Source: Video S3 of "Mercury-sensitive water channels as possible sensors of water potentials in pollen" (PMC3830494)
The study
The authors grow pollen tubes of lily (Lilium longiflorum) in vitro and study how water enters the growing tube and how tubes respond to mercuric ions (HgCl2). They combine light and electron microscopy, osmotic experiments and a computer model of tip growth.

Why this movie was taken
It shows one living tube bathed in strongly hypertonic medium (0.8 M sucrose; the basic growth medium has 0.3 M) containing 100 µM HgCl2. The high sucrose draws water out of the cell. No fluorescent marker or genetic modification is described; the image is a single greyscale transmitted-light view. The printed clock runs from 36.594 to 119.946 s, with 42 frames about 2 s apart. It is not stated whether clock zero is the moment of solution change. No scale bar is shown.

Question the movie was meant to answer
How do the tube, its tip and its contents look and behave over time in hypertonic sucrose with mercury?

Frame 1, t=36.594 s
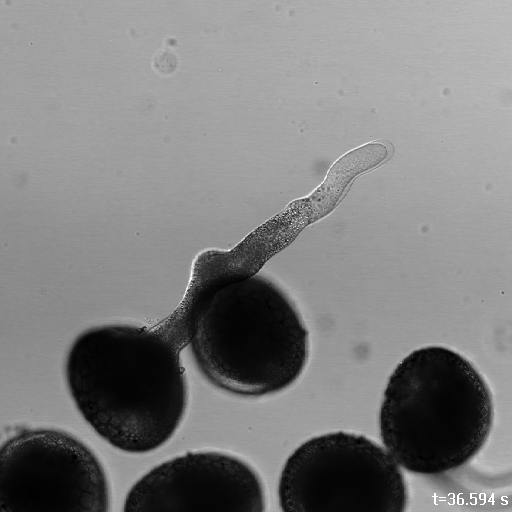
A lily pollen tube is a single cell growing out of its grain by adding wall only at the tip. Turgor normally presses the protoplast against a thin, extensible, pectin-rich apical wall, while secretory vesicles supply new membrane and wall material. In growing lily tubes, actin-driven streaming carries organelles up the cortex and back through the core, keeping the larger ones out of the vesicle-rich apex. Water must enter continuously to fill the new volume. Here 0.8 M sucrose reverses that gradient and pulls water out, while mercury blocks many aquaporins but also attacks protein thiols generally. The test is how the protoplast loses volume, and whether its membrane and contents still behave as in a living cell.

The tube is already plasmolysed: the rounded protoplast has pulled back from the apical wall, which remains as an empty, smooth cap, and a narrower gap runs along one flank. Turgor there must be essentially lost, so normal growth is not possible now. The membrane front is smooth and sharp, suggesting an intact protoplast. Light-scattering organelles, probably including amyloplasts and lipid bodies, crowd the shank, whereas the distal cytoplasm is pale and finely granular, so some zonation persists. One frame cannot show whether streaming continues or retraction is still under way.

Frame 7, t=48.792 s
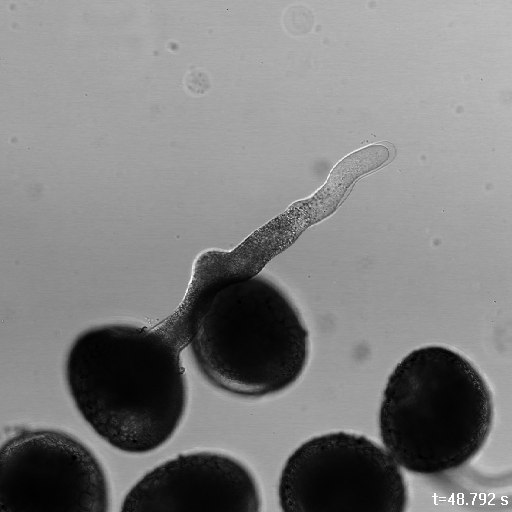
The protoplast has almost stopped shrinking. Over these 12 s its rounded front stays the same distance behind the empty apical wall, and the flank gap does not widen. Wall and protoplast shift slightly together, in the direction debris drifts in the medium, so this is probably passive displacement of the tube rather than tip growth. Most of the visible retraction therefore happened before the recording began. The cell may be close to osmotic balance with the sucrose, or mercury may have slowed further water loss; without a mercury-free tube these cannot be separated.

The plasma membrane still looks smooth and continuous, with no leakage of cytoplasm into the gap. Dark organelles where the granular shank meets the pale distal cytoplasm have changed their arrangement, and the shank behind the neck is already a little darker, so scattering organelles may be gathering there. This fits continuing intracellular movement, but over so short a time I cannot call it organised streaming. The pale zone itself persists.

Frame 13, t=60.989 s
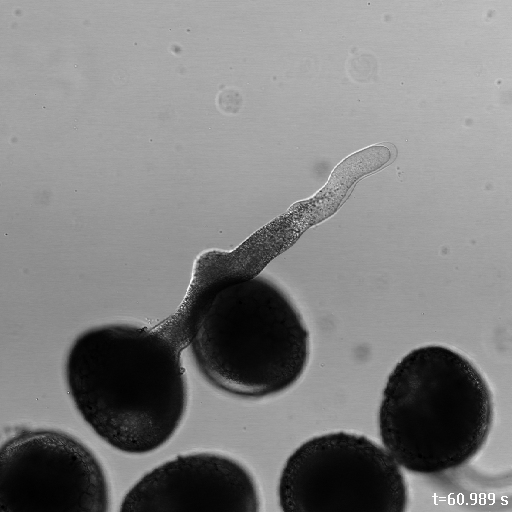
The protoplast holds a nearly steady plasmolysed volume. Its rounded front remains the same distance behind the empty apical wall, and the flank gap does not widen. Wall and membrane again move together by a small amount, so this remains passive displacement, in keeping with particles drifting past in the medium, rather than renewed growth. A stable gap means little net water is crossing the membrane. That fits near-equilibrium with the sucrose, although mercury-slowed water loss remains possible.

The contents are less static than the outline. The shank and neck have darkened a little further, and a few more dark organelles lie on the tip side of the neck, so organelles are probably beginning to enter the base of the pale zone and zonation may be loosening there. The apex is no more speckled than before. Residual cytoskeletal transport or undirected motion could explain the shift, and a slight tilt could add to the darkening; I cannot trace a sustained streaming path. The membrane edge remains smooth, with no visible leakage, so gross rupture has not occurred.

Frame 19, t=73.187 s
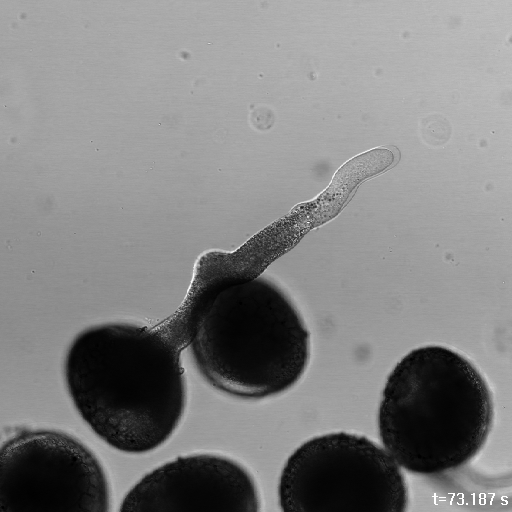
The plasmolysed protoplast is still holding its volume, with its rounded front the same distance behind the empty apical wall and the flank gap not widening. The wall and front have been carried together about a third of a tube width since the recording began, while the parent grain stays nearly fixed and the neighbouring grain the tube rests against is nudged the same way. This fits slow passive bending in moving medium. Net water loss at the tip therefore remains too small to detect.

The organelles go on gathering toward the tip. More large dark bodies, perhaps lipid droplets or amyloplasts, stand out where the dense shank meets the pale cytoplasm, and the neck and shank keep darkening while the apex does not. This supports my suggestion that organelles are entering the base of the pale zone, but they have not invaded the apex, so zonation persists. Residual actin-myosin transport or passive drift could move these bodies; I see no sustained streaming loop.

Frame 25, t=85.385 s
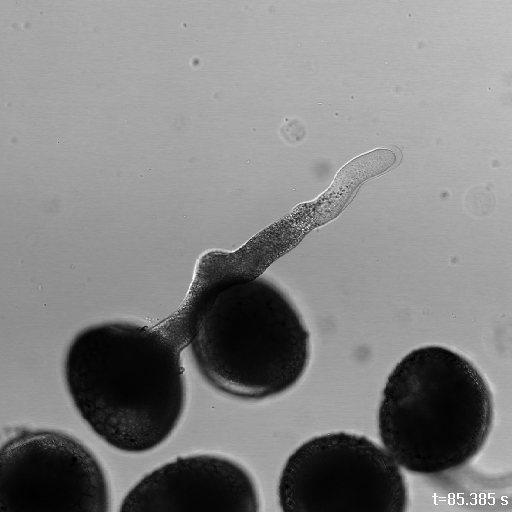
The protoplast still shows no further shrinkage. The apical gap is unchanged within error, and the flank gap may be slightly narrower, but that difference is too small to call reswelling. The membrane front stays rounded and sharp, so the protoplast still appears intact. Wall and front shift together by a small amount, again without tip growth.

The organelle boundary has advanced. Many dark grains now lie in the neck between the dense shank and the pale cytoplasm, with a file strung toward the tip. Over roughly the last 20 s at least one body beside the flank opposite the gap has crept tipward past the stationary outline of the neck, at about 1% of a tube width per second. Such sustained, directed movement is more likely residual actin-myosin transport than passive mixing, although slow drift of the cytoplasm could also carry it. The apex remains pale, and I see no return flow that would show fountain streaming.

The shank behind the neck has become darker rather than looser, which fits more scattering organelles collecting there, though a slight tilt of the tube could contribute.

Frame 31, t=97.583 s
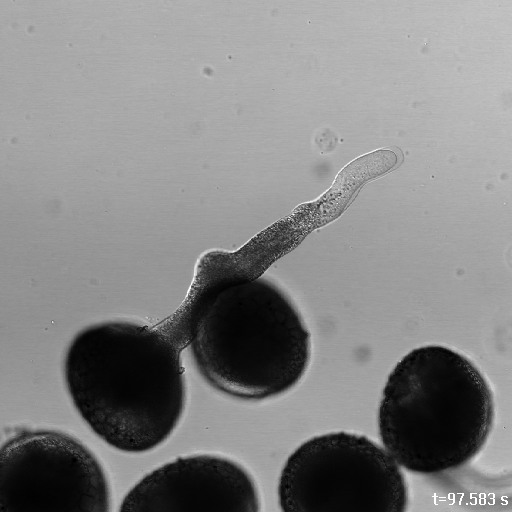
The cell keeps its plasmolysed volume while its organelles go on moving inside it. The apical gap is unchanged and the flank gap at most slightly narrower than at the start, so there is no clear reswelling. Net water flow stays too small to see, from osmotic balance, mercury-slowed exchange, or both. Wall and membrane front again shift together slightly, in the direction the medium carries its debris, which fits passive bending. The front remains smooth, with no visible leakage.

In the neck, many dark bodies keep their identity over several frames and creep rather than being reshuffled. The clearest ones, beside the flank opposite the gap and at the leading end of the file, move tipward at about 1% of a tube width per second, whereas some nearer the core move slowly back. If the tube is 15–20 µm wide, that is about 0.15–0.2 µm/s, close to lipid droplets in normal Arabidopsis tubes (0.22 µm/s), which only wobble when actin or myosin is inhibited [PMC10346980]. Residual actin-myosin transport is therefore probable. The two directions hint at counterflow, but too few bodies can be followed to call it a fountain loop. The neck grows darker and more crowded, while the apex stays pale.

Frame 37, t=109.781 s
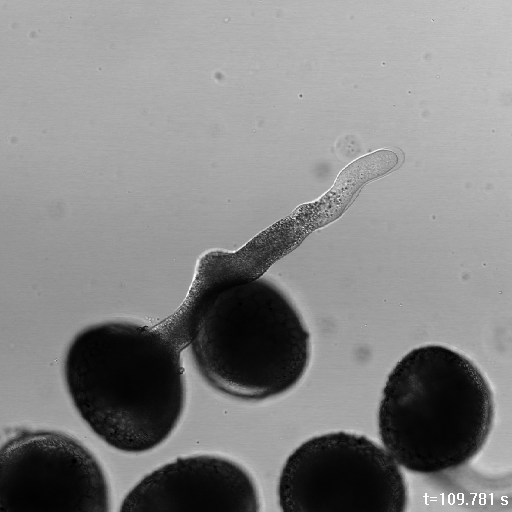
The protoplast remains plasmolysed at nearly constant volume, with the apical gap unchanged, the flank gap slightly narrower than at the start and the membrane front still smooth. More than a minute without further retraction makes osmotic balance the simpler reading, though mercury-slowed water loss could be equally invisible over this time.

Organelle movement has not run down. Dark bodies continue to creep along the neck, and the leading ones travel on toward the tip through paler cytoplasm, while others in the core drift back. The balance is a net advance: about twice as many dark bodies now lie beyond the neck as at the start, and the neck and shoulder have darkened, yet the apex stays pale. If this is actin-myosin transport, mercury has not fully stopped the motors or their ATP supply, although myosins are generally sensitive to thiol reagents. More tipward than return movement would pile organelles up in this way. Slow cytoplasmic drift or a slight tilt remains possible, and no complete streaming loop is traceable.

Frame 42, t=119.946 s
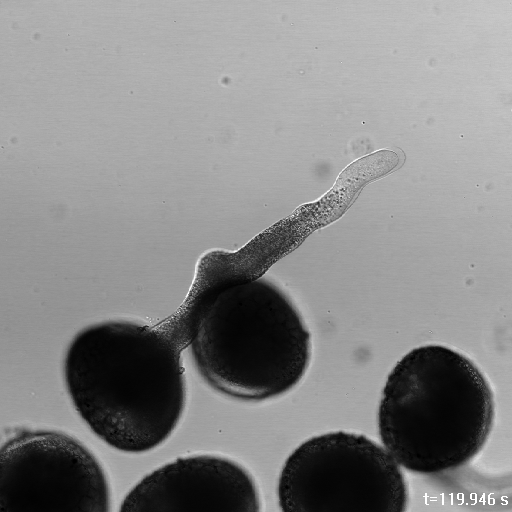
The protoplast ends the recording still plasmolysed and apparently intact. Its membrane front stays smooth and the apical gap has not changed. The flank gap is roughly a fifth narrower than at the start; that could be slight local movement of membrane or wall, or tilt, and is no proof of reswelling. Over about 83 s the cell shows no further shrinkage. Without a mercury-free tube, this plateau cannot show whether mercury altered water permeability.

The dark organelles have made a net advance. A loose file now reaches farther into the pale cytoplasm, the number of dark bodies beyond the neck has about doubled since the start, and the neck behind them is clearly darker. Some faint specks also lie nearer the apex, but most large bodies remain behind it. The tube therefore keeps its zonation, with the border pushed toward the tip, and probably retains some actin-myosin transport. I can trace no complete fountain-like return stream. Focus drift is an unlikely cause, because the surface texture of neighbouring grains did not sharpen and individual bodies were seen travelling.

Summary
A lily pollen tube grows when turgor presses its protoplast against an extensible apical wall that secretory vesicles renew. Here 0.8 M sucrose draws water out, and 100 µM HgCl2 can block many aquaporins and attack other thiol proteins. By 36.6 s the tube was already plasmolysed: its rounded protoplast had left the apical wall as an empty cap, with a narrower gap along one flank. From 36.6 to 119.9 s the apical gap stayed constant within a few percent and the flank gap narrowed only slightly, so net water flow was too small to detect at the tip. The tip was carried about half a tube width, but the bend behind it shifted too and the distance between them barely changed, which indicates passive movement of the tube rather than tip growth. Meanwhile organelles made a slow net advance. The neck between the dense shank and the pale distal cytoplasm darkened steadily, the number of dark bodies beyond it about doubled, and some crept tipward at about 1% of a tube width per second while others in the core moved back. The apex stayed mostly free of large bodies. Residual actin-myosin transport is probable, not proven.

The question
The movie answers it partly. It clearly shows a non-growing, plasmolysed tube with a smooth, apparently intact membrane front, an empty apical wall and a stable apical gap (compare 36.6, 85.4 and 119.9 s). Its contents remain zoned, but organelles gather at the neck and the border moves toward the tip (36.6, 73.2, 97.6 and 119.9 s). I cannot trace complete fountain streaming, and a slight tilt may add to the darkening. The onset of plasmolysis was not recorded. The movie cannot say what mercury did to water permeability, because there is no mercury-free tube and the stable volume fits osmotic balance as well as slowed exchange. Mercury is also not a uniform blocker: it raised the water permeability of one purified spinach aquaporin [PMC5004352].

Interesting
First, the protoplast separates at the apex and along one flank but shows no obvious gap along most of the shank. Membrane-wall adhesion may vary around the tube, or distal water loss may be greater. I am confident of the pattern in this focal plane, not of the cause. Three-dimensional membrane imaging, with and without mercury, would test it.

Second, organelles pile up at the neck and push into the base of the pale zone, while large ones stay out of most of the apex. Tipward transport may outpace return, with an apical actin barrier or crowding still holding them back. I am fairly confident of the net advance, less of its motor. Lipid droplets in Arabidopsis tubes need actin and myosin to travel [PMC10346980]; fast organelle tracking, live actin imaging and latrunculin B would test this here.

Third, the emptied apical cap keeps its smooth dome without visible collapse, so the wall probably holds this shape without turgor. I am fairly sure of the shape here, but sucrose entering the gap could prevent collapse, and another plasmolysed tube filmed for this study has a flattened, angular cap, so the dome is not always kept. Indentation before and after plasmolysis, and pectinase treatment, would test wall stiffness.

